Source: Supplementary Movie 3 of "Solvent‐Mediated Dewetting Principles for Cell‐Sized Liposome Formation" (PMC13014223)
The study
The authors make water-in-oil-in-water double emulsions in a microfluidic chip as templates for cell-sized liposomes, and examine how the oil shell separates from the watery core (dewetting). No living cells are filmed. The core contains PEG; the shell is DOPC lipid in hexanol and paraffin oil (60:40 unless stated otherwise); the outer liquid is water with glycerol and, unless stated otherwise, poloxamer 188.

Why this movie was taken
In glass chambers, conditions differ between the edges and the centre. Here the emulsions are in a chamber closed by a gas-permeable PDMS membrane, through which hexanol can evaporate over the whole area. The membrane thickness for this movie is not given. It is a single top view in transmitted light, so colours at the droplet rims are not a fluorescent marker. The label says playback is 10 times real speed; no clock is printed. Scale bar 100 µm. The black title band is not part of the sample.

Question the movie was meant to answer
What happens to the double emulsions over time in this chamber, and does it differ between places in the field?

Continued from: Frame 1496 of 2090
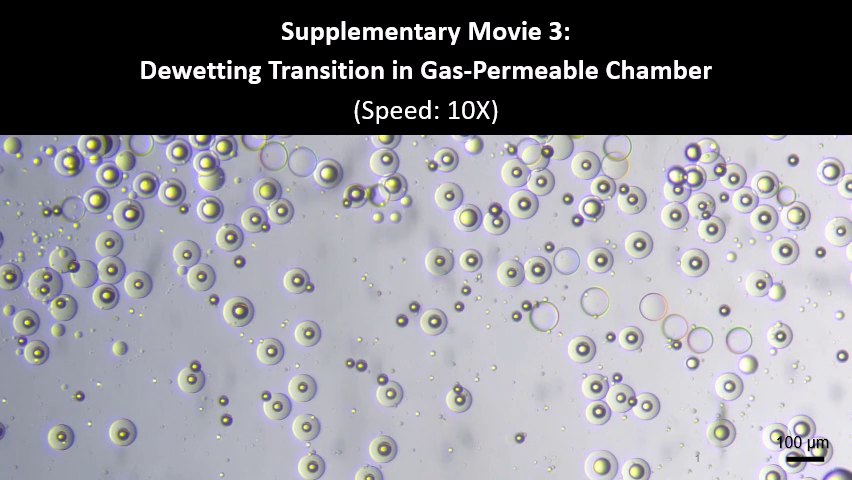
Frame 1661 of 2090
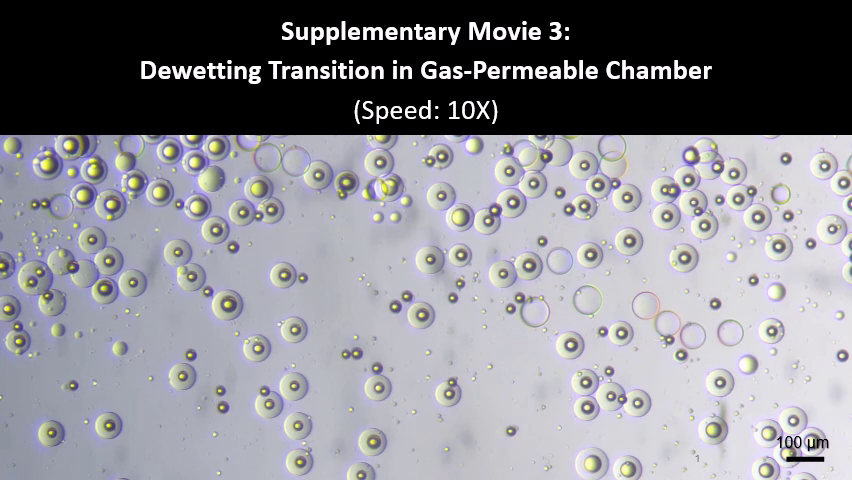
Failures still outnumber new dewetting, while the remaining intact shells stay metastable. At the right, a finished emulsion beside a pale free droplet loses its core early in the interval, leaving a small dark drop next to the unchanged droplet. Farther up on the same side, a second and a third emulsion, near a small intact shell, also end as dark drops. Bilayer rupture remains the likeliest cause, although no pale cloud marks core release this time. The nearby shell survives, as do the other thin-rimmed holdouts at the middle right and upper left.

The commonest change, however, is rounding-up: about seven emulsions, from the upper centre to the far right, exchange a broad cap for a compact drop and keep their cores, so most survive this step.

At the upper left and left edge, small stray oil droplets drift against finished emulsions, and some sit beside or over the caps. Most remain distinct, so contact does not quickly merge the oils, perhaps because lipid and poloxamer coat their surfaces. The fused emulsion likewise keeps two oil drops, and the pair sharing one drop stays separate, so both arrangements are long-lived.

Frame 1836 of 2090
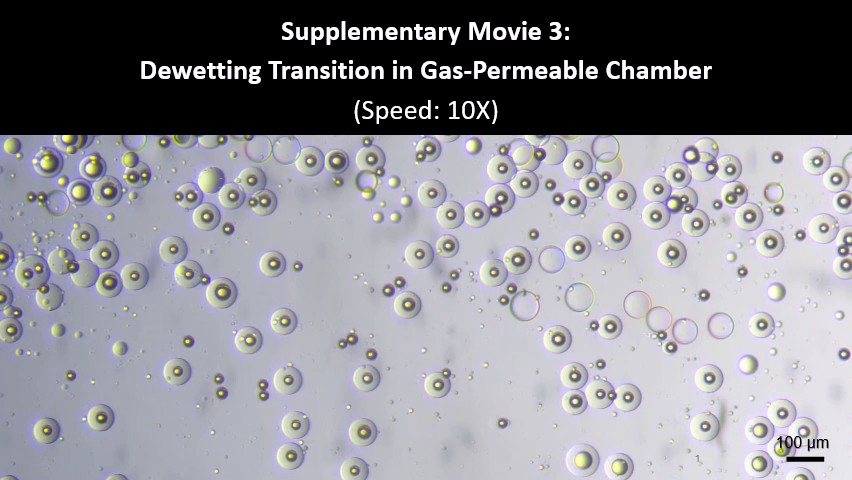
Broad oil caps are becoming scarce as finished emulsions either round up their oil or fail. In the upper centre, one emulsion abruptly exchanges its broad, pale cap for a small, dark-rimmed drop while its core stays round. A large-capped one at the lower right does the same, as do others at the upper left. Gradual hexanol evaporation cannot explain such a sudden change and no departing oil is seen, so the oil most likely contracts into a bead that stays on the core.

Other emulsions lose the core. One that overlapped a small intact shell at the upper centre disappears early in the interval, leaving dark drops and the shell itself unbroken. One in the lower half, left of centre, already carrying a compact drop, also fails, so an emulsion that survives rounding-up can still rupture later. Several in the crowded upper left fail too, at least two of them releasing a diffuse pale plume, as expected from bilayer rupture; one leaves its oil drop resting on a neighbour.

All the middle-right holdouts remain thin-rimmed. Position still seems to matter for the late stages too, since the remaining large caps are mostly in the upper left, where dewetting was delayed.

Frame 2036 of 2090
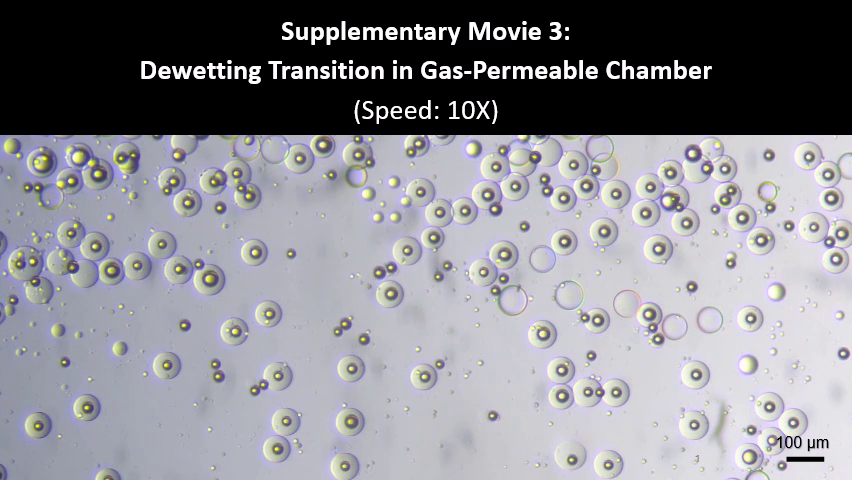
One of the long-standing middle-right holdouts finally dewets, late in the interval: the shell wedged between two close neighbours opens an inner ring, passes through a thickened rim and carries a compact oil drop over its core, while both neighbours and the rest of the group stay thin-rimmed. This corrects my impression that the group might never switch. Slow hexanol loss or a chance film opening could explain it, and again one collapse does not trigger the next.

In finished emulsions the last broad caps keep rounding up. Two neighbours at the lower border right of centre and one in the upper left abruptly exchange theirs for compact drops. Two of these cores stay firm, but one at the lower border is already growing fainter and smaller beside its drop. Near the scale bar, another emulsion rounds up its oil and then loses its core, leaving a dark drop, probably by bilayer rupture.

Also in the upper left, a large, pale, rounded body slides over a dewetted emulsion and then collapses suddenly. The emulsion's core survives, with a smaller patch of oil now beside its own drop. If the body was oil, as I assumed earlier, it has probably contracted onto that emulsion; an oil-poor core rupturing is also possible.

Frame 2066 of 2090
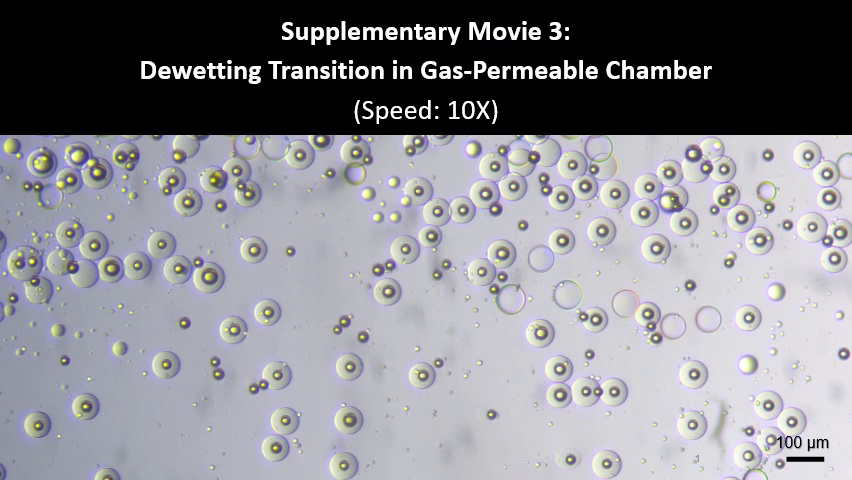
The population is still ageing by core loss and oil rearrangement, and no shell newly dewets. At the lower border right of centre, the emulsion whose core was already fading beside its compact cap continues to empty: the core shrinks and pales over tens of frames until almost only the dark drop remains, with a faint pale haze beside it. Slow leakage through a ruptured bilayer fits this best. Its neighbour, which rounded up its oil at nearly the same time, keeps a firm core, so rounding-up does not by itself decide survival.

In the upper left, a dewetted emulsion's off-centre oil becomes a broader, darker patch spread farther over a core that stays round. Oil from an overlapping body has probably joined its cap, although simple sliding over the core would look similar. Nearby, a pale droplet against a pair of oil drops shrinks, then gives way to a small drop, perhaps by contracting or coalescing.

The remaining middle-right holdouts stay thin-rimmed, and their recently switched neighbour keeps its compact cap, so its dewetting has not reversed.

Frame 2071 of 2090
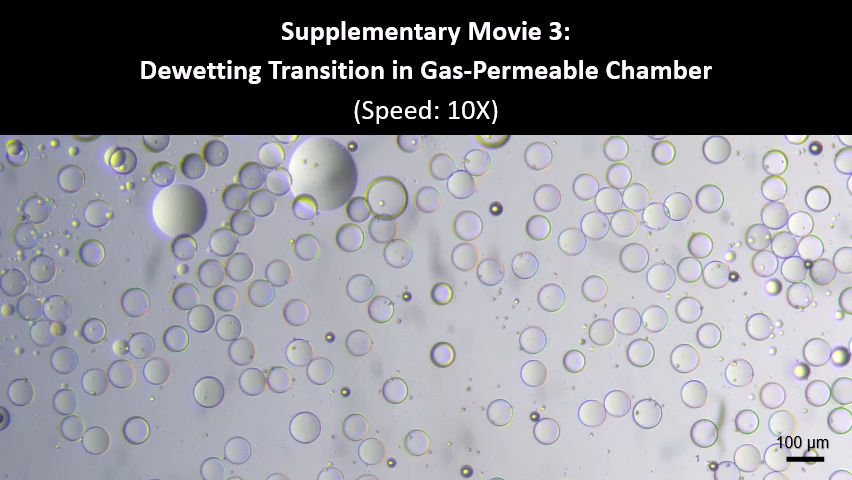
The emulsions have not re-formed their shells: the recording almost certainly jumps back to an early stage of the same experiment. Within two frames nearly every dewetted emulsion is replaced by an intact, thin-rimmed one, and the two large bodies and the oversized thick-rimmed emulsion beside them return. Ruptured cores could not regain their contents, nor all caps spread again at once, and almost nothing moves after the switch. Dewetting is therefore not shown to reverse.

The juxtaposition makes the overall outcome plain. Early on, shells are intact across the field, with divided interiors only near the large bodies; by the end, most survivors carry a compact oil drop over the core, and there are visibly fewer round cores, as expected from rupture, fusion and drift out of view.

About ten small dark drops already lie among the intact emulsions, so such drops are not all remnants of failed dewetted cores; some are probably stray oil or products of earlier breakup.

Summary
These are cell-free liposome templates: PEG-containing water cores wrapped in DOPC-bearing oil. Hexanol loss probably makes the oil a poorer lipid solvent, letting the two monolayers adhere while oil retracts into a cap; the bilayer itself is not resolved. No clock is printed, so I give frame numbers.

At frame 1 shells were intact. By frame 21, after a cut, most looked thin-rimmed and uniform. About a third had dewetted by frame 236, three fifths by frame 316 and three quarters by frame 431. Each switched quickly: an opening appeared, oil collapsed off-centre, then the cap re-centred. Switching slowed through frames 561–871, with rare late events by frames 1016, 1126, 1496 and 2036.

From about frame 330 dewetted emulsions took a second abrupt step: the broad cap became a compact drop on an unchanged core, probably by rounding up. Others lost the core, emptying in the clearest cases into a pale plume, as in bilayer rupture. One touching pair fused before frame 1126. Some middle-right shells never switched. At frame 2071 the recording almost certainly jumps back to an early stage, so the intact shells there are not re-formed ones.

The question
The movie answers partly. What happens over time is clear: most intact shells (frames 1 and 21) become cores carrying oil caps (frames 236–431), whose oil then becomes compact, one emulsion at a time, while some cores fail (frames 321–2066).

Dewetting does differ between places, mainly in timing. It began along the lower border, with the upper band and far right later (frames 236–431) and the upper left also late (frame 431). Yet switched and intact emulsions lie side by side, and holdouts persist at the middle right (frames 1016 and 1496), so position is not the whole explanation. One field, with gaps in the recording and no glass control or marked chamber edges, cannot show whether PDMS removes the edge–centre difference.

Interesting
1. Neighbouring shells switch at very different times, and one collapse does not trigger the next. Shell thickness, lipid content, depth or chance film opening could set each threshold. I am confident of the spread, not its cause. Tracking individual emulsions with confocal shell measurements and labelled lipid would test this.

2. Dewetting looks like two steps: shell to broad cap, then broad cap to compact drop. The drop is about 30 µm across, similar on surviving cores and after core loss, and no oil is seen leaving, so the oil probably rounds up rather than escapes. Another movie of this study, an hour after formation in the same type of chamber, shows compact oil drops still attached. Related double emulsions can also stay partly dewetted for days, or rupture during dewetting (PMC13102286). In resolved failures here, rounding-up comes first or together with emptying, though many cores survive it. The volume is inferred; side views with dyed oil and survival curves would test it.

3. Touching emulsions behave differently: two pairs apparently merged their caps but kept separate cores (frames 871 and 1361), while another fused cores yet kept two oil drops (frame 1126). Oil and core barriers may therefore fail independently. I am moderately sure. Two-colour core and oil dyes, with varied poloxamer, would test this.

